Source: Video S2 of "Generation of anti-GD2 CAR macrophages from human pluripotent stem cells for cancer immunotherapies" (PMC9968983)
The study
The authors insert a chimeric antigen receptor (CAR) against GD2, a surface antigen of neuroblastoma, into human pluripotent stem cells, differentiate these into macrophages, and test how the macrophages behave with tumour cells. Macrophages from unedited stem cells (wild type, WT-M) are the comparison.

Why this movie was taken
It is the WT-M half of a pair of time-lapses; the other uses CAR macrophages. CHLA-20-AkaLuc-GFP human neuroblastoma cells are co-cultured with WT-M (no CAR; H9-derived in the related figure) at an effector-to-target ratio of 3:1, i.e. three macrophages per tumour cell. Green is GFP, carried by the tumour cells; macrophages carry no stated fluorescent label and are seen in the transmitted-light image. Single panel, 70 frames, covering about one day; exact frame interval and scale are not given, and no clock or scale bar is visible.

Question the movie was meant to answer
What happens over a day to the number, shape and position of GFP-labelled tumour cells cultured with unmodified macrophages, and how do the two cell types interact?

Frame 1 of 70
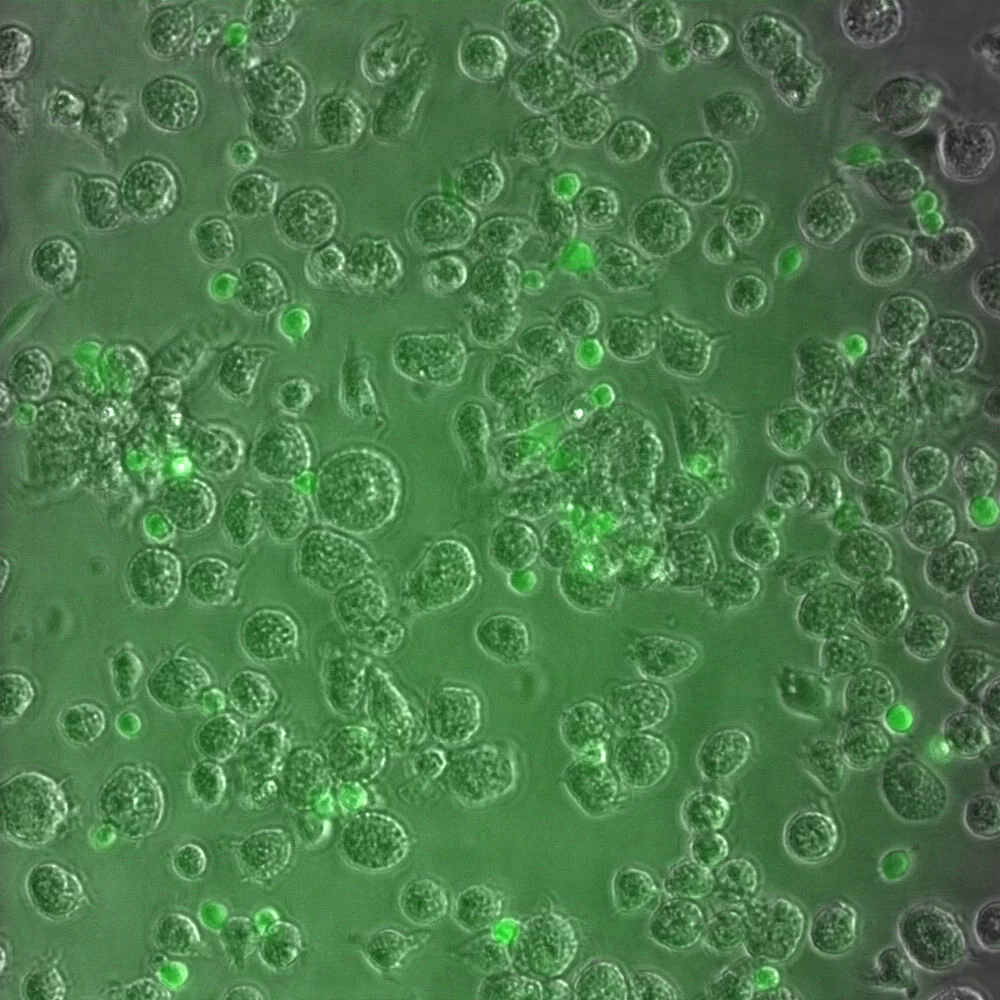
Two human cell types share this dish: unmodified stem cell-derived macrophages, and neuroblastoma cells that make GFP. The macrophages are the large, granular, unlabelled cells, their texture probably reflecting vesicles and lysosomes; the tumour cells are the smaller GFP-bright ones. Macrophages normally probe neighbours by touch and engulf a target when "eat me" signals, such as exposed phosphatidylserine or bound antibody, outweigh "don't eat me" signals such as CD47. These macrophages have no CAR to read GD2 as a target, so the movie tests how far their innate recognition alone restrains living tumour cells.

At the start, most tumour cells are round and compact, as expected if they were recently plated and are still attaching, though rounding could also mark stressed cells. A few are already tapered or spindle-shaped, so adhesion has begun. Many macrophages are also round, while others extend ruffles or pointed processes. The macrophages clearly outnumber the targets, and many tumour cells already touch one. In the dense macrophage clumps, GFP appears as irregular patches, which could be tumour cells trapped among them, lying above or below them, or partly engulfed. One frame cannot separate these, and contact alone is not killing. The diffuse GFP-channel haze also makes faint signal over macrophages poor evidence of uptake.

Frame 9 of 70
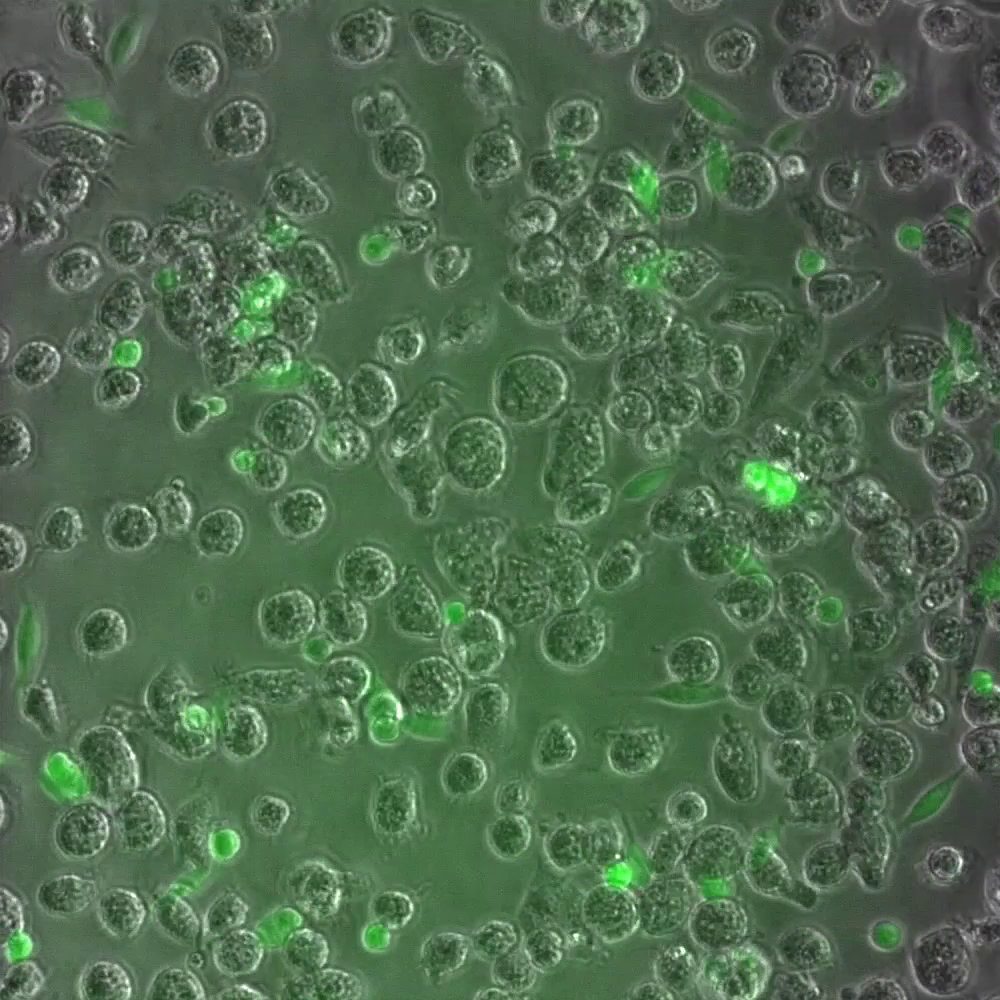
The neuroblastoma cells are attaching and spreading, so the early rounding was at least partly recent plating. More of them are now flattened GFP-positive spindles, some squeezed between macrophages, as expected once integrin adhesions and actin can pull the cell out along the substrate. Others remain round.

The macrophages keep changing shape and neighbours: several have elongated or grown processes, which fits continual probing by touch. The largest macrophage and both main clumps shift together, so that shared displacement is probably stage drift rather than migration, and cells entering or leaving view make counts unreliable.

In the central clump, scattered GFP patches have given way to a compact, very bright, lobed cluster with macrophages around it. Tumour cells may be aggregating or rounding up there, perhaps dying, or being enclosed by macrophages. A few macrophages seem to overlap GFP, so occasional uptake is possible but unproven. Many tumour cells persist despite contact, so innate recognition has not cleared them quickly.

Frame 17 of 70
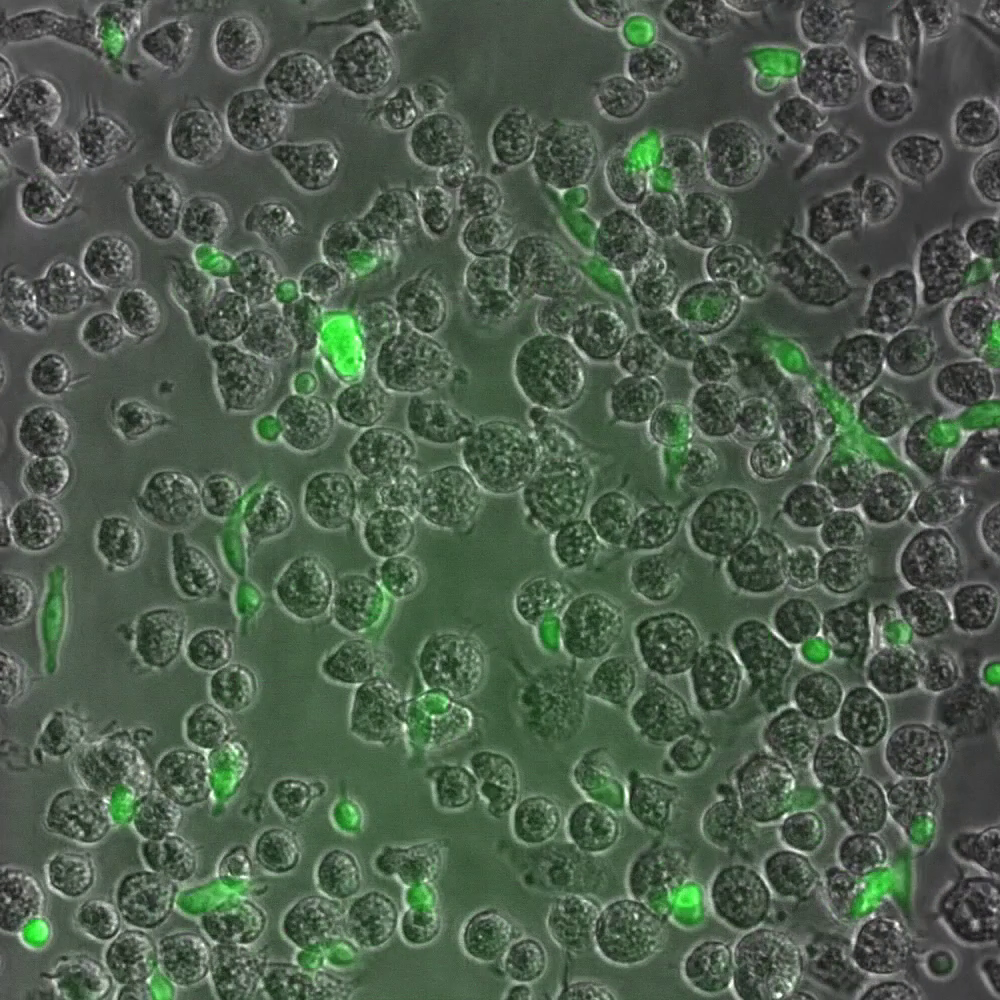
The neuroblastoma cells are cycling between rounded and spread shapes rather than being steadily destroyed. The compact bright cluster among the central macrophages soon loosened, and elongated GFP-positive cells extended from the same neighbourhood. That weakens my earlier suggestion of death or enclosure there. A cluster pulling apart, or daughter cells flattening after mitosis, fits better, though I cannot trace each cell.

The other macrophage clump shows the opposite: its irregular GFP patches drew together into one intense, smooth-edged mass. Retraction and rounding pile GFP into a thicker, brighter body, so this could be aggregation, entry into division or early death.

More tumour cells now form long spindles, some linked end to end and threading between macrophages, so adhesion and the actin cytoskeleton still work despite contact. A few macrophage-like outlines contain GFP, including an oval one near the central clump; these are candidates for uptake, but overlap would look the same. Innate recognition has caused no obvious clearance so far.

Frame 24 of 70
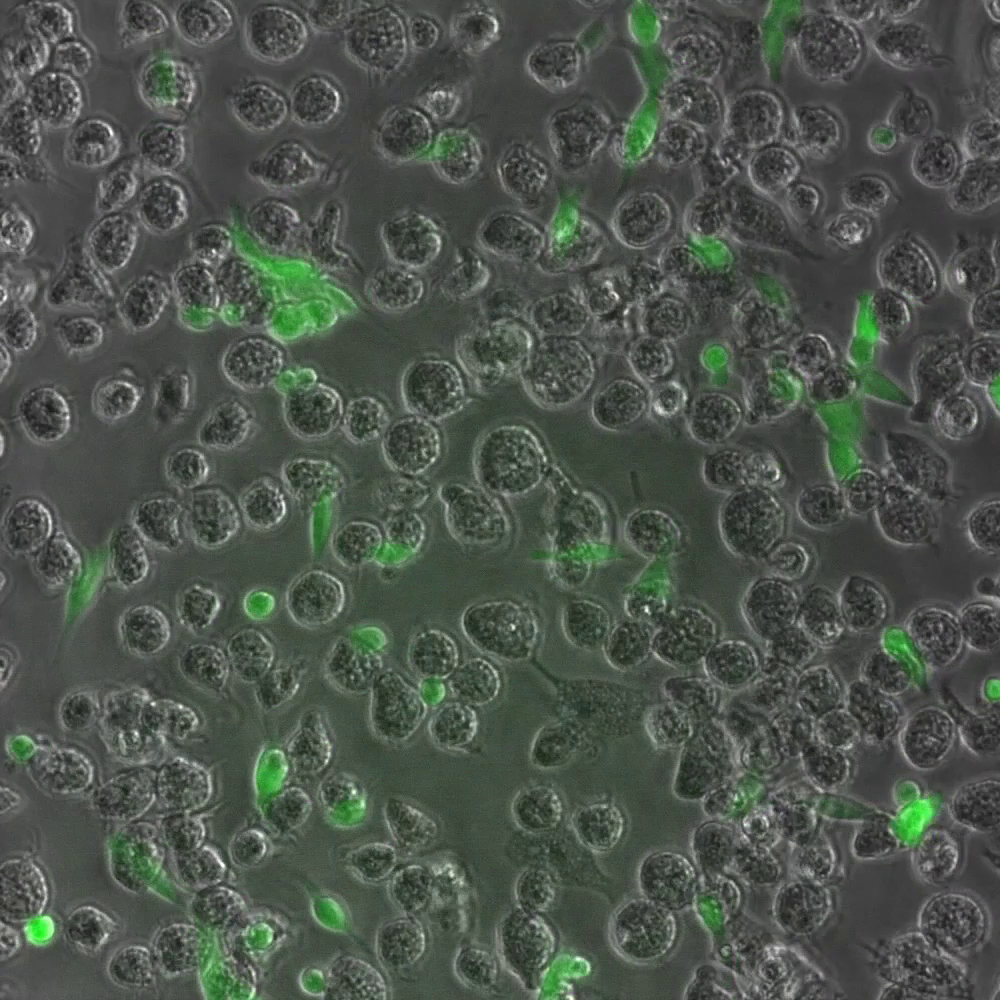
The neuroblastoma cells in the intense mass were alive and adherent, since the mass opened out instead of breaking up. It first pushed out short arms, then flattened into a fan of overlapping GFP-positive cells, with rounded lobes left at one edge. That weakens early death as an explanation and favours a transient aggregate whose cells regained traction through actin and integrins. Thinning would spread the GFP and dim it, although the background haze fell too, so dimming need not mean GFP loss.

Beside this patch, a few small GFP-positive beads stay against one macrophage. Their size suggests blebs or apoptotic fragments, so occasional tumour cell death is plausible, but I see no clear engulfment. One bright sphere near the field edge has not spread yet, but it keeps its GFP signal, so an unattached living cell is likelier than a dead one.

Elsewhere, spindles and branched chains persist among macrophages that keep changing shape. A few macrophage-like outlines overlap GFP, still ambiguous for uptake. Unmodified macrophages touch tumour cells often, yet widespread clearance is not evident.

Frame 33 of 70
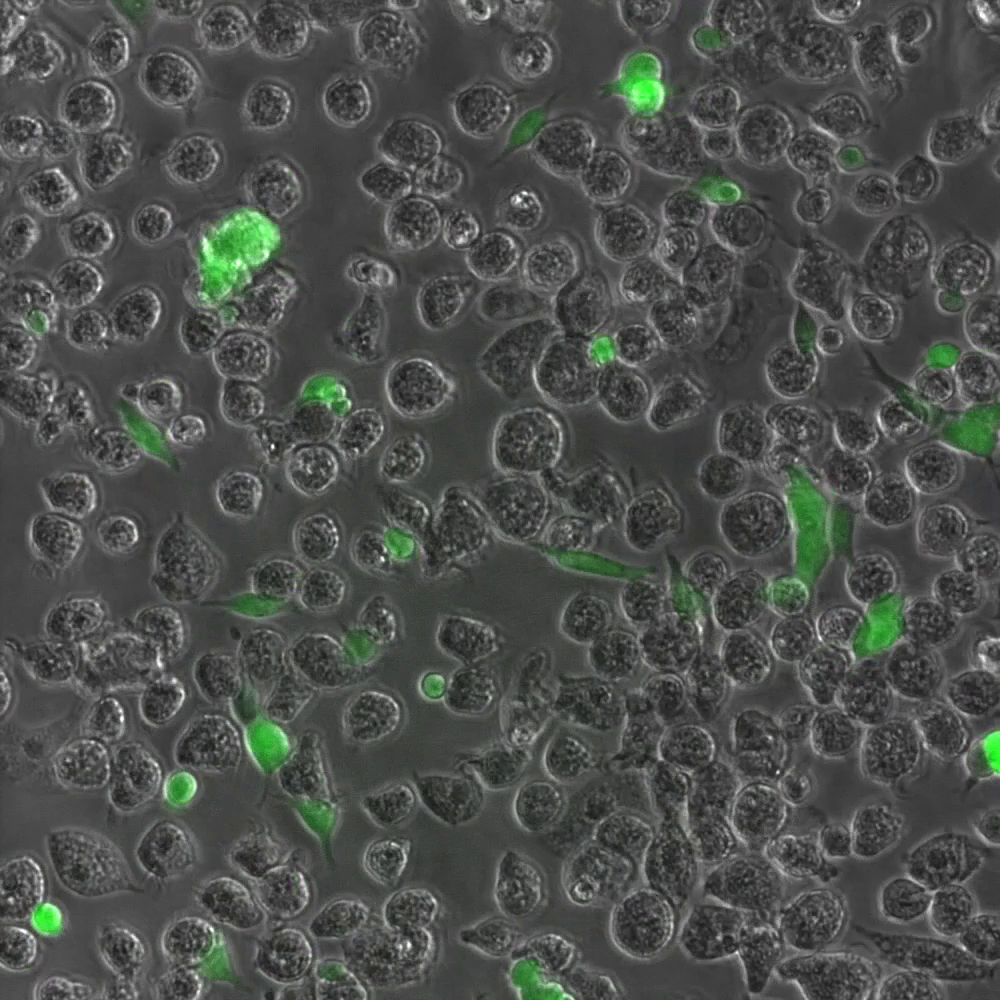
The neuroblastoma cells are still remodelling their adhesions beside unmodified macrophages. A rounded cell near one macrophage group tapers and becomes a spindle almost in place, direct evidence that rounding here need not mean death. The broad fan contracts briefly, spreads again, then abruptly gathers into a lumpy, bright mass. Loss of traction with actomyosin contraction would explain that reversal, although early death is possible until it respreads.

Elsewhere, a spindle chain shortens into a bright doublet with thin lateral tails, perhaps retraction fibres left by a cell rounding for mitosis; overlapping cells would look similar. In the crowded macrophage region, GFP-positive cells become compact and briefly lobed, then broad, flat cells occupy that neighbourhood, so the lobes were not clearly terminal blebs.

A compact GFP-positive cell comes up against the macrophage that already carried the beads, appears at different points around its rim from frame to frame, and now sits on it as a bright cap. That motion and its strong GFP fit a living cell, probably the same one throughout, better than debris being taken in; only the beads beside it look like fragments. Many tumour cells remain adherent, so the macrophages' innate recognition still produces no widespread clearance.

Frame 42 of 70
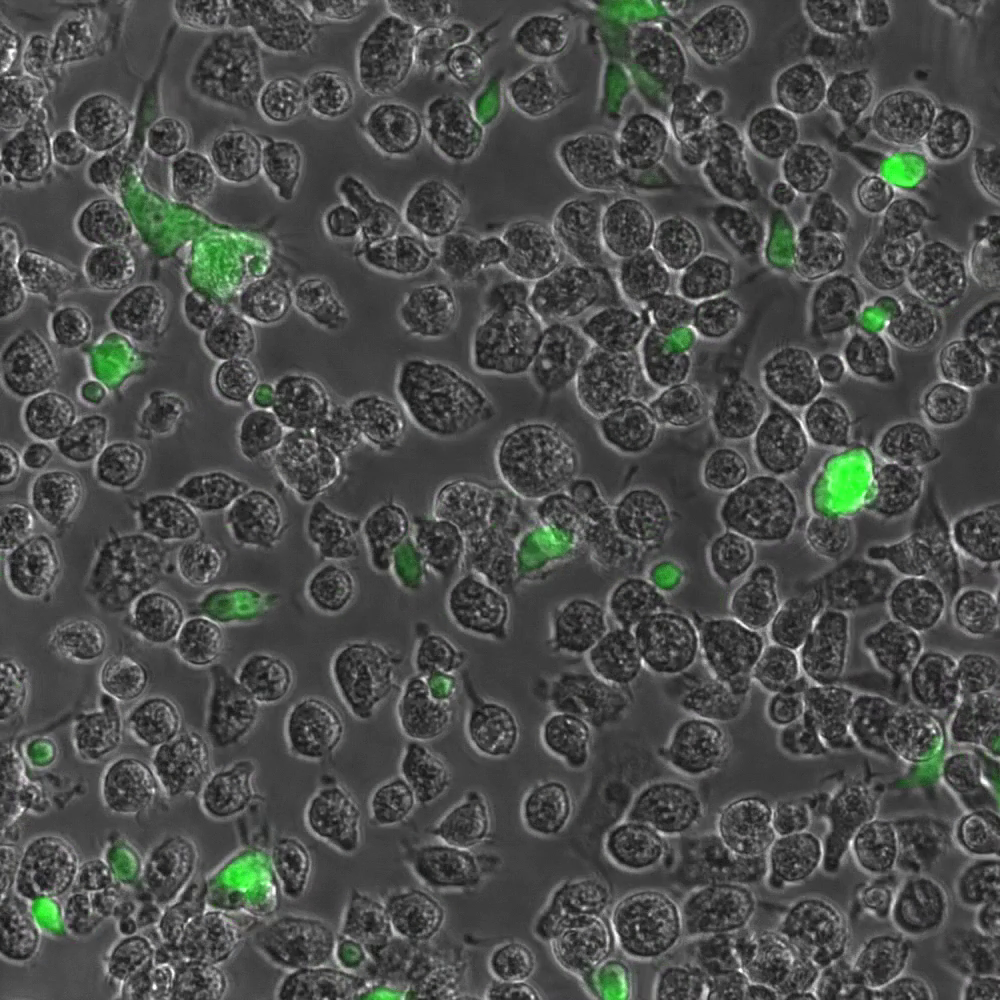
The neuroblastoma cells keep remaking their attachments, and the lumpy mass on the less crowded side was alive. Over this interval it loosens, flattens and sends out a long process between macrophages, which argues against the early death I left open. The bright doublet in the upper field briefly shows a third lobe, contracts again, then opens into flatter, tapered cells. Several neighbours piling up and separating fits that better than a single division.

Among the crowded macrophages, broad flat cells go the other way. They narrow, round into an intense doublet, briefly form several lobes, then pack into one mass within about a frame. Actomyosin contraction and cell-cell adhesion could produce this; the lobes could also be death blebs, so respreading is the test.

The GFP-positive cap lets go of its macrophage instead of being engulfed. It rounds up bright, slips off, and appears to elongate against a neighbouring spindle, leaving one small bead among the macrophages. The bright sphere near the field edge, round for most of the movie so far, stretches into a tapered cell beside two macrophages, so it too was alive. Fewer long spindles remain, yet compact survivors persist, so reduced spreading is not evidence of clearance.

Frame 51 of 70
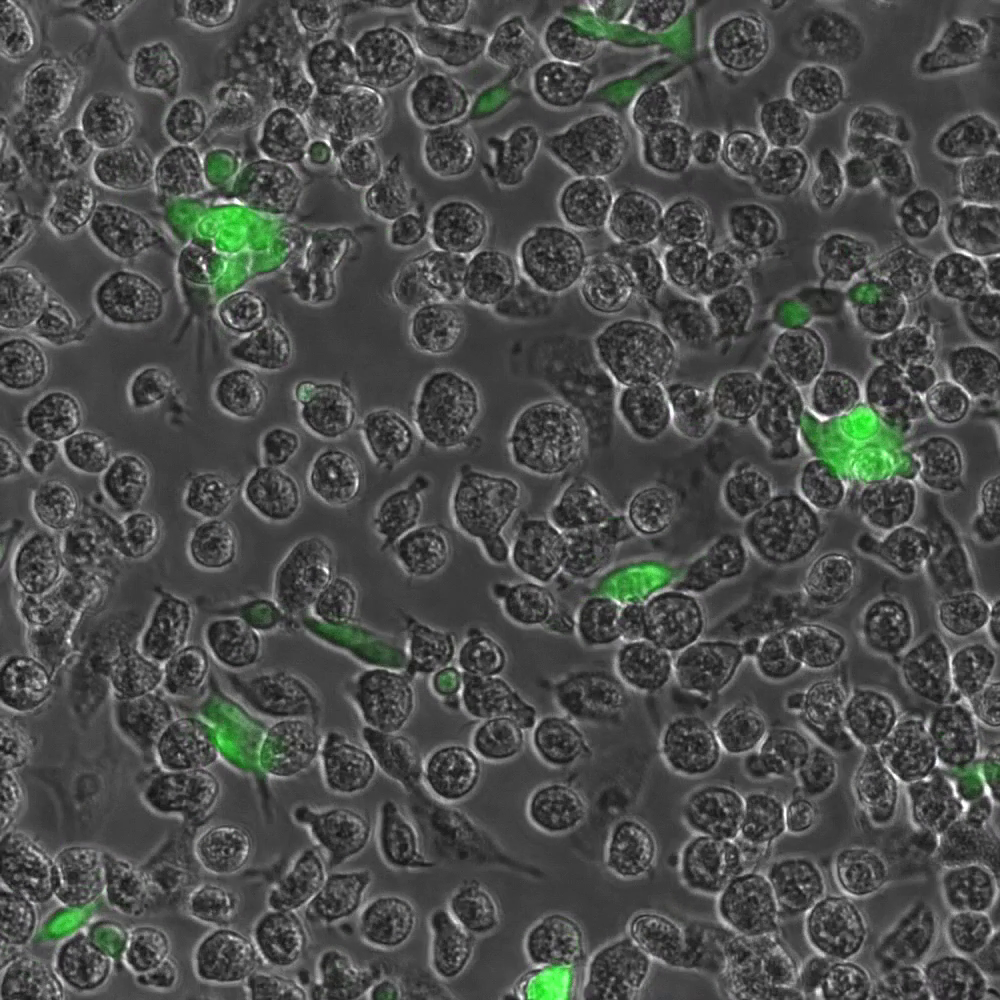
The neuroblastoma cells packed into the intense mass among the crowded macrophages pass the respreading test. The mass smooths into a compact, phase-bright oval, holds that form for a few frames, then turns angular and flattens, leaving two rounded bodies within it. That argues against death; restored adhesion explains it, and mitotic rounding of some cells is possible, though no division is resolved.

The opposite fan first draws out into separate spindles, two of which round up bright before it regathers into a dense patch with thin basal fibres, consistent with actomyosin contraction pulling against residual adhesions. A small round GFP-positive cell below the central macrophages becomes a spindle and meets a neighbour, so even compact bodies can be viable. Another tumour cell rounds and travels more than its own length between macrophages before elongating; GFP overlapping an adjacent macrophage there is only a candidate for partial uptake.

Separate GFP-positive bodies drop from about 26 to 16, yet total GFP-positive area falls by less than a tenth, so much of the drop is probably cells merging. One small bead against its macrophage never spreads and loses about half its GFP signal while the living cell near the field edge keeps most of its own. A dying fragment being degraded fits, though the frames cannot show whether it is inside the macrophage.

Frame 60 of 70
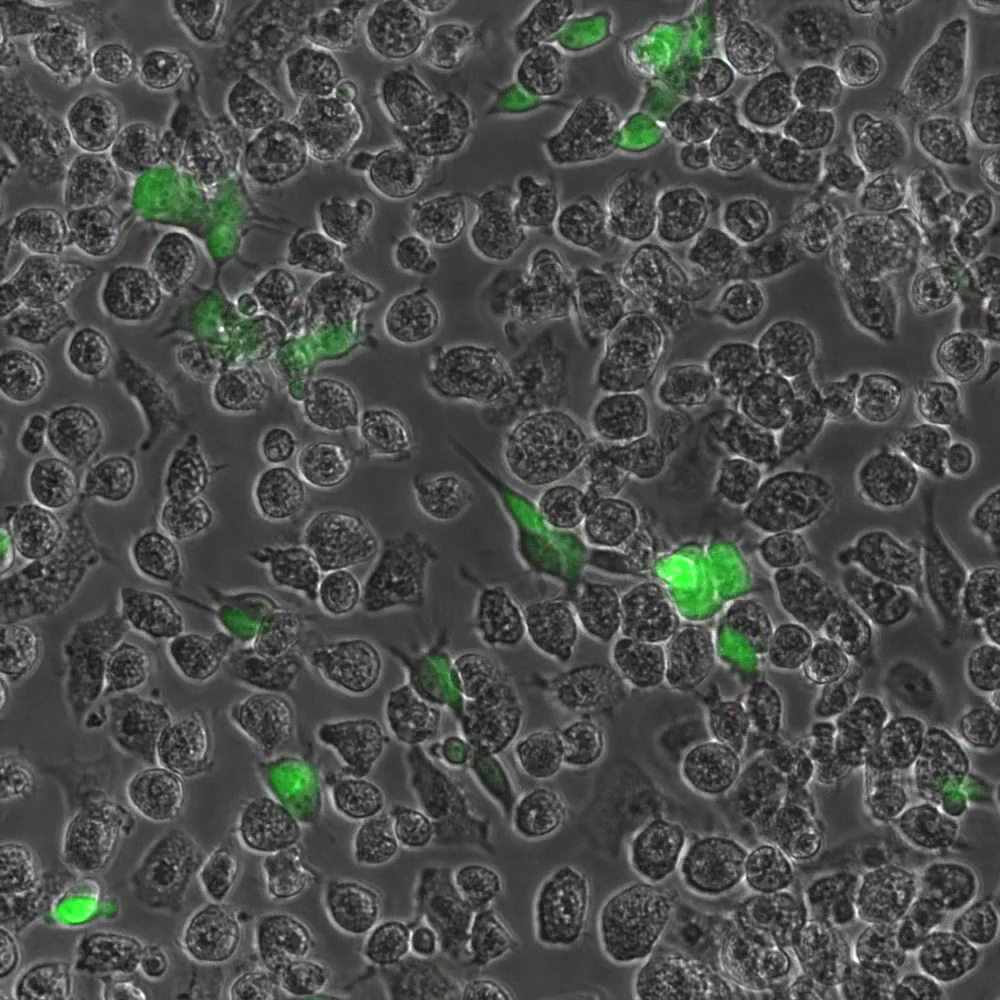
The neuroblastoma cells now show real collective movement past unmodified macrophages. The intense cluster extends a thinner end into a gap, its bright body follows, and within nine frames it has shifted between three and four typical macrophage diameters while the largest macrophage barely moves. It then becomes lobed, and a smaller GFP-positive cell lies separate beside it. Protrusion, rear contraction and cell-cell adhesion would explain this; nudging by macrophages may contribute.

The opposite patch does the reverse, loosening into several flatter, dimmer cells, so its last contraction was reversible too.

Below the largest macrophage, a spindle contracts until its GFP overlaps a granular outline, looking much like uptake, then re-emerges as a long tapered cell. The earlier partial-uptake candidate likewise remains a compact, distinct tumour cell, which weakens both as engulfment. Near the crowded edge, a tumour pair is overlapped by granular macrophages, then re-emerges as two linked spindles and moves toward the edge of the field. Only faint GFP over macrophages is left there at the end, and movement beneath them or out of view explains that more simply than uptake. Innate recognition still leaves most visible tumour cells motile.

